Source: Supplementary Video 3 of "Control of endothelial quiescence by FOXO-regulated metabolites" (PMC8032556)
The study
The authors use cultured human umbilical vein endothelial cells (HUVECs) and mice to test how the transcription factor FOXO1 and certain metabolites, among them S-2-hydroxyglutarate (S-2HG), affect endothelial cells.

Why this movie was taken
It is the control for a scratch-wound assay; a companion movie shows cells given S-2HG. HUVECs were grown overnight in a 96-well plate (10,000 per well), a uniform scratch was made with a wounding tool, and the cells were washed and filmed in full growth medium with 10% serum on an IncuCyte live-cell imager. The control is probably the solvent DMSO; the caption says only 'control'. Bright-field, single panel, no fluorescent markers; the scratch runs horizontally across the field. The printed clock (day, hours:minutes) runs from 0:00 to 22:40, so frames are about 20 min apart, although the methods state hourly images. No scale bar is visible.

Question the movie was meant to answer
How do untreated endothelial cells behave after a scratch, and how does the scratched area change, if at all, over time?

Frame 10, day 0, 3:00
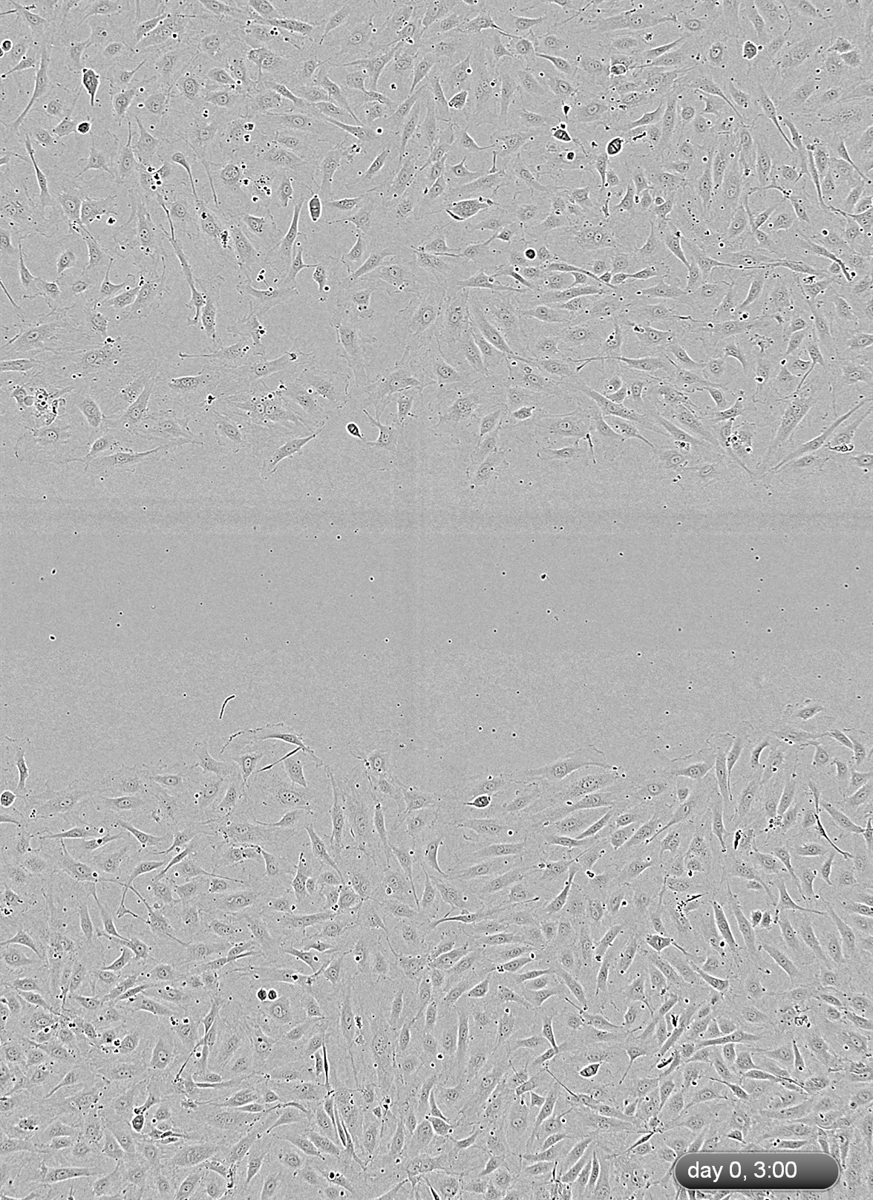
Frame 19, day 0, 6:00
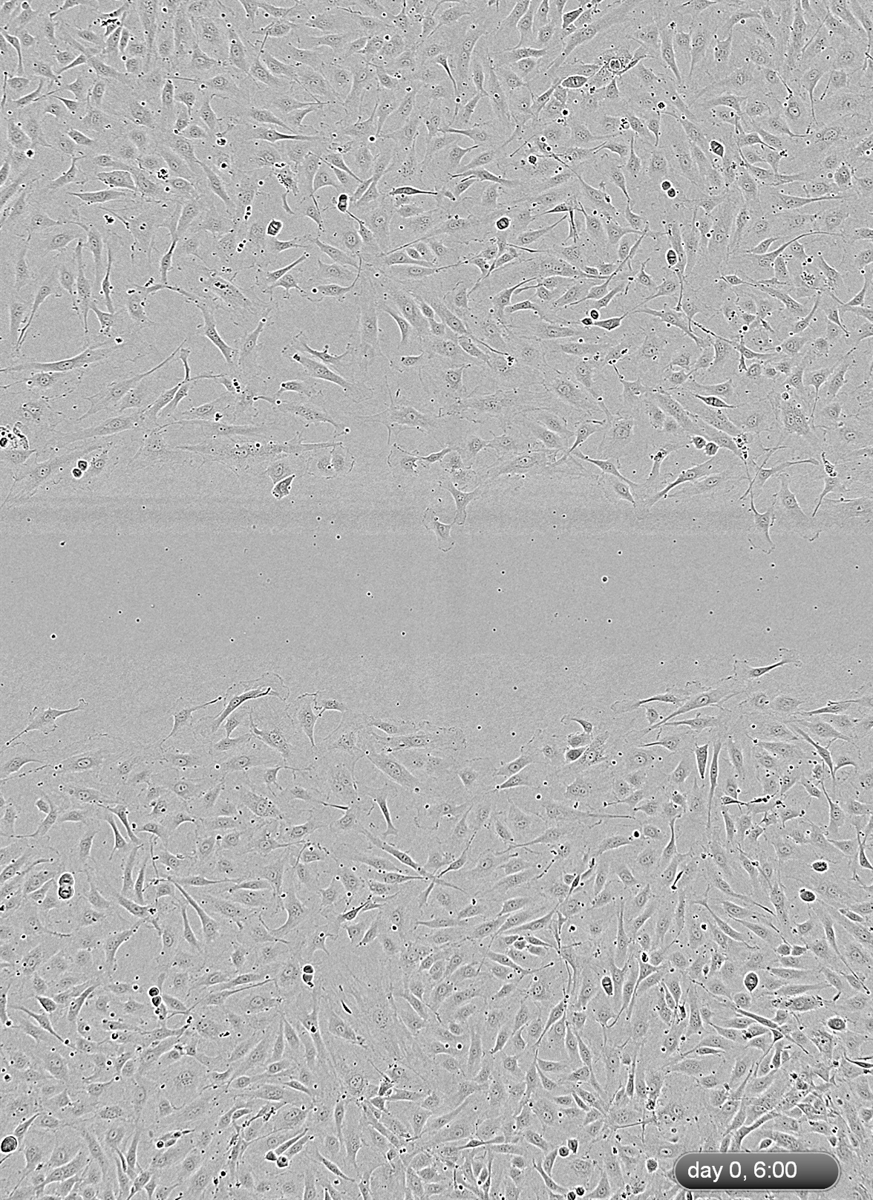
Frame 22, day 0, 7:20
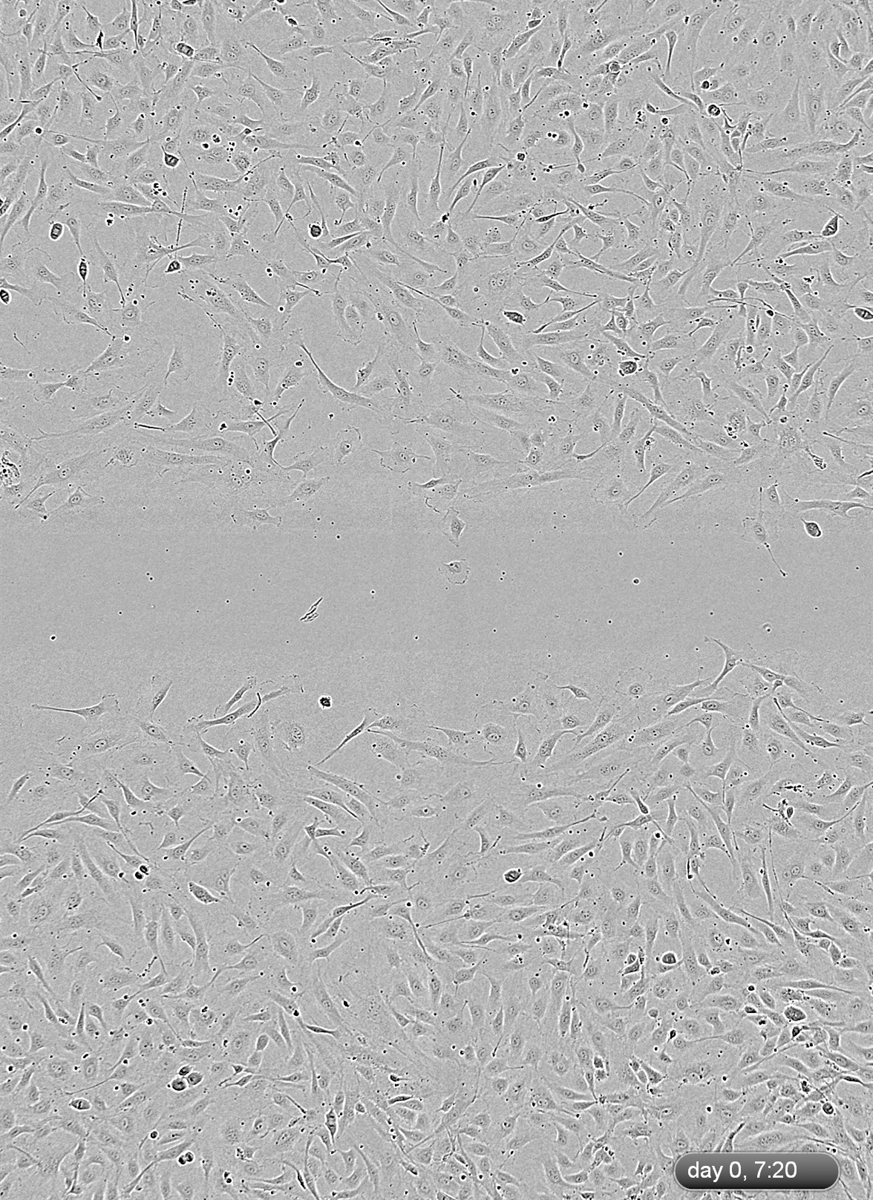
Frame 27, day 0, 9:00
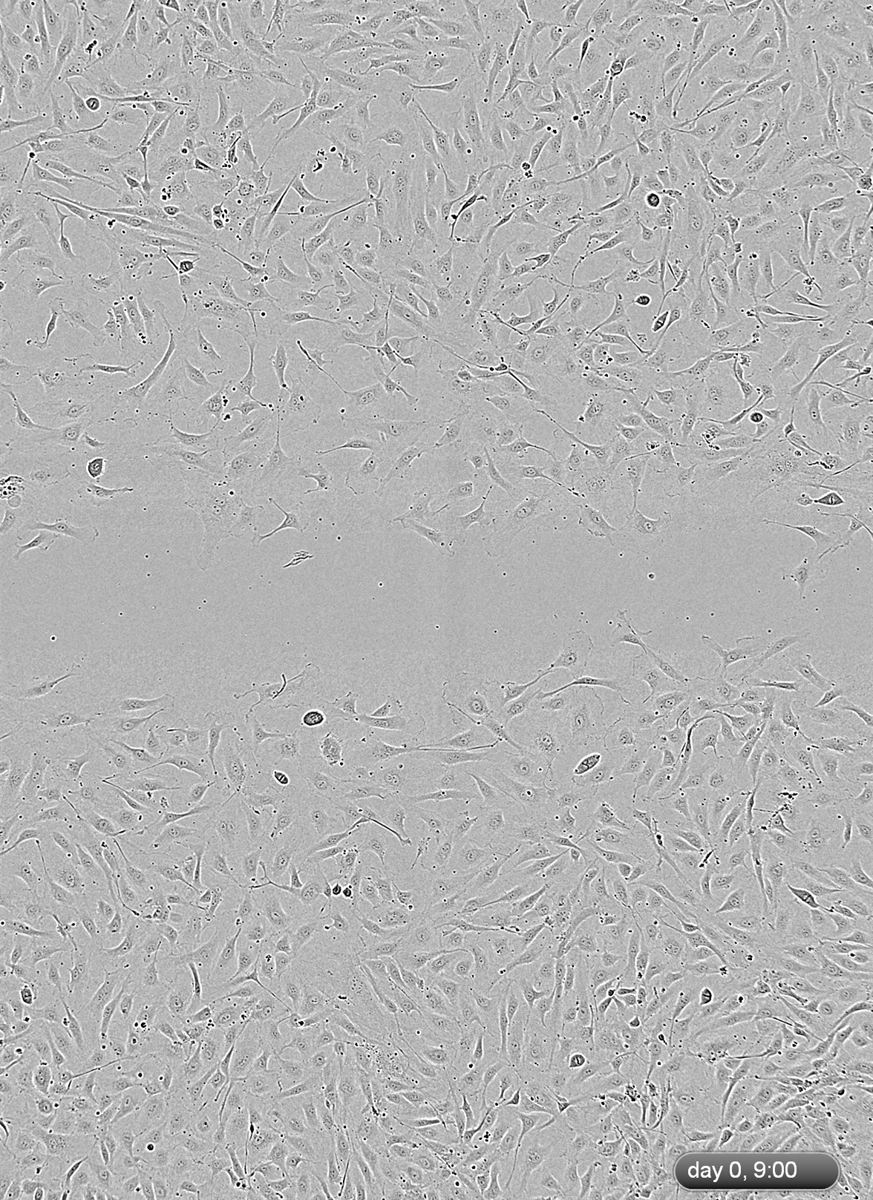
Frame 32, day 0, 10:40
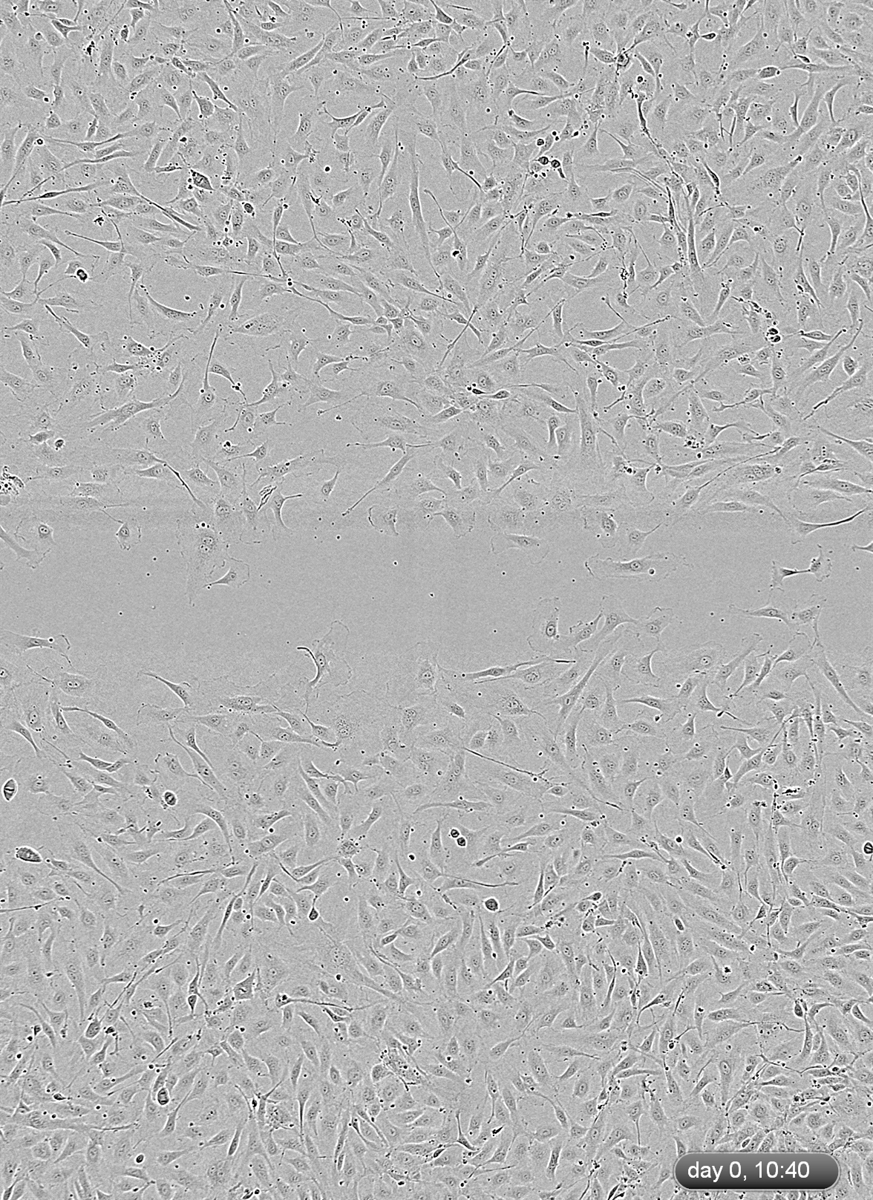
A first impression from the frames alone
A detached leader keeps its front facing the gap, then is drawn back after a follower touches it. Seen: a stretched leader carrying a visible particle lies alone at 7:20, shorter and crescent-shaped, with its broad margin still facing the gap. At 7:40 a follower has extended a thin process to it and it lies sideways. By 8:20 its body has moved back toward the front. Established: cadherin contacts can transmit tension and set polarity in endothelial sheets. Inference: contact with a follower may recapture or repolarise a leader, so coupling restrains as well as guides. This is one cell at 20-minute sampling, with a missing frame at 6:20, so the cause is unproven.

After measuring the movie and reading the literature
Escaped blood-vessel cell returns after a neighbour touches it
One blood-vessel lining cell broke away from a wound edge, was touched by a thin arm from the cell behind and moved back within 20 minutes, but only 2 of 5 clear touches found were followed by such a return and at least one other cell turned back with no visible touch, so the touch is not shown to be the cause.

Cause is untested here, and the count is against a simple rule: of 5 clear contacts that I found by hand in two scratch movies, 2 were followed by retreat, 2 by advance and 1 by division. What follows concerns one cell.

That cell, a HUVEC leader at the middle of the upper wound edge, does break away, is touched from behind, and goes back. It carries a dark particle, and the follower has distinctive nucleoli, so both can be followed. Corrected against three immobile specks, the leader advanced 29 px between 7:00 and 7:20 and 5 px by 7:40, then returned 29 px by 8:00 and did not regain the ground by 9:20. The clock is continuous apart from the missing 6:20 frame, before the key steps.

The first reader's order of events is incomplete. At 7:00 a process from the same follower already appears to touch the leader's flank, and the large advance came next. By the second contact, at 7:40, the leader had slowed and lay sideways, and the follower was moving back. Over the next interval the linking process shortened and thickened and both cells moved toward the front, by about 29 and 11 px. I infer that a shortening adhesive link may have towed the leader; adhesion and force were not measured. Gap-facing protrusions persist at 8:00-8:40, so a clean reversal of polarity is not supported. Intrinsic back-and-forth motion is about equally likely.

Other cells are mixed. An S-2HG leader touched by a thin process went back about 11 px, but its follower did not withdraw. Another S-2HG cell went back 20 px with no visible link when it turned, and a third 23 px with no clear contact at its start. One S-2HG leader whose tail touched a rear cell then advanced 15 px. A control leader touched at 9:40 rounded and divided. A rough census found large backward steps rare in separated objects (0 of 100 and 1 of 248 over 20 px), but it includes debris and loses contacted cells.

The source paper reports only closure and whole-field images for this assay. In print, tethered 4T1 carcinoma cells leave and about half return, often with lamellipodial reversal, and HUVEC leader-follower tug-of-war is established. What is left is a single endothelial example at a wound edge. A fair test needs 1-2 min imaging, every leader scored with and without contact, and cutting of the link.

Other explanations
1. Intrinsic back-and-forth motion of a stretched endothelial cell, contact coincidental; about 0.4. For: the focal nucleus had already gone back about 9 px at f19-20, though the particle stayed still; an S-2HG cell at f61-63 returns from y 545 to 525 with no visible link when the turn begins. Against: in the automatic census of separated objects, 0 of 100 steps in control and 1 of 248 in S-2HG were retreats over 20 px; that one is the linked f46 cell, whose nucleus moved only about 4 px, so it is mainly shape change. The census includes debris and loses contacted cells: weak evidence.
2. Contact-triggered repolarisation by signalling rather than pull; about 0.15. For: sideways lobes at f23. Against: gap-facing protrusions in f24-26.
3. Ordinary contact inhibition of locomotion as the whole account; about 0.03. A leader touched from behind should move into the gap; this fits the f21-22 advance and the follower's withdrawal, not the retreat.
4. Identity swap, drift or clock jump; about 0.02, excluded by particle, nucleoli, specks and clock.

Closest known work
PMC5862898 (opened), nearest: 4T1 mammary carcinoma cells. Departing cells stay joined by thin tethers with E-cadherin at the attachment; about 50% of more than 100 tethers complete a departure-return cycle, and the lamellipodium often reverses. Same: thin link, outward cell returns as it shortens. Differs: carcinoma, sparse culture, tether drawn out at departure. Left as new: one endothelial cell at a wound edge, touched afresh after an apparent separation.
PMC8110786 (opened at passages): HUVEC scratch wounds, leader-follower tug-of-war at VE-cadherin junctions. Same cells and assay; in the passages read leaders pull followers, with no recapture of a detached leader.
PMC4776176 (opened at passages): HUVEC leaders joined to followers by actin cables and discontinuous junctions; no return of detached leaders in the passages read.
PMC6110746 (opening only): epithelial followers pull on prospective leaders; about leader emergence.
PMC4552721, PMC5988567, PMC4398973 (openings only): contact inhibition of locomotion in neural crest and fly haemocytes; differs, being mostly repulsion.

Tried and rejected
Drift and clock artefacts rejected; identity swap rejected. Automatic census: finds the focal 29 px advance, but picks up floating debris (x about 300) and drops a cell once it touches the front, so it cannot compare contact with no contact. Hand-found cases are few and unblinded. Results against a contact rule: control f21 contact, then 29 px advance; S-2HG f15 contact (by the leader's own tail), then 15 px advance (y 704 to 689) as the rear cell rounded; control f29 contact, leader shifts back up to about 10 px by eye while rounding for division, uninterpretable; S-2HG f61-63, 20 px return without visible contact; S-2HG f20-22, 23 px return (y 690 to 713) with no clear contact at its start. I had considered that outcome depends on the follower advancing or withdrawing; dropped, since the S-2HG look-alike does not fit. Positions in a check are seeded local minima, good to a few px; its S-2HG fiducials sometimes caught the wrong mark, so those steps are uncorrected. Ten literature searches returned no endothelial recapture report.

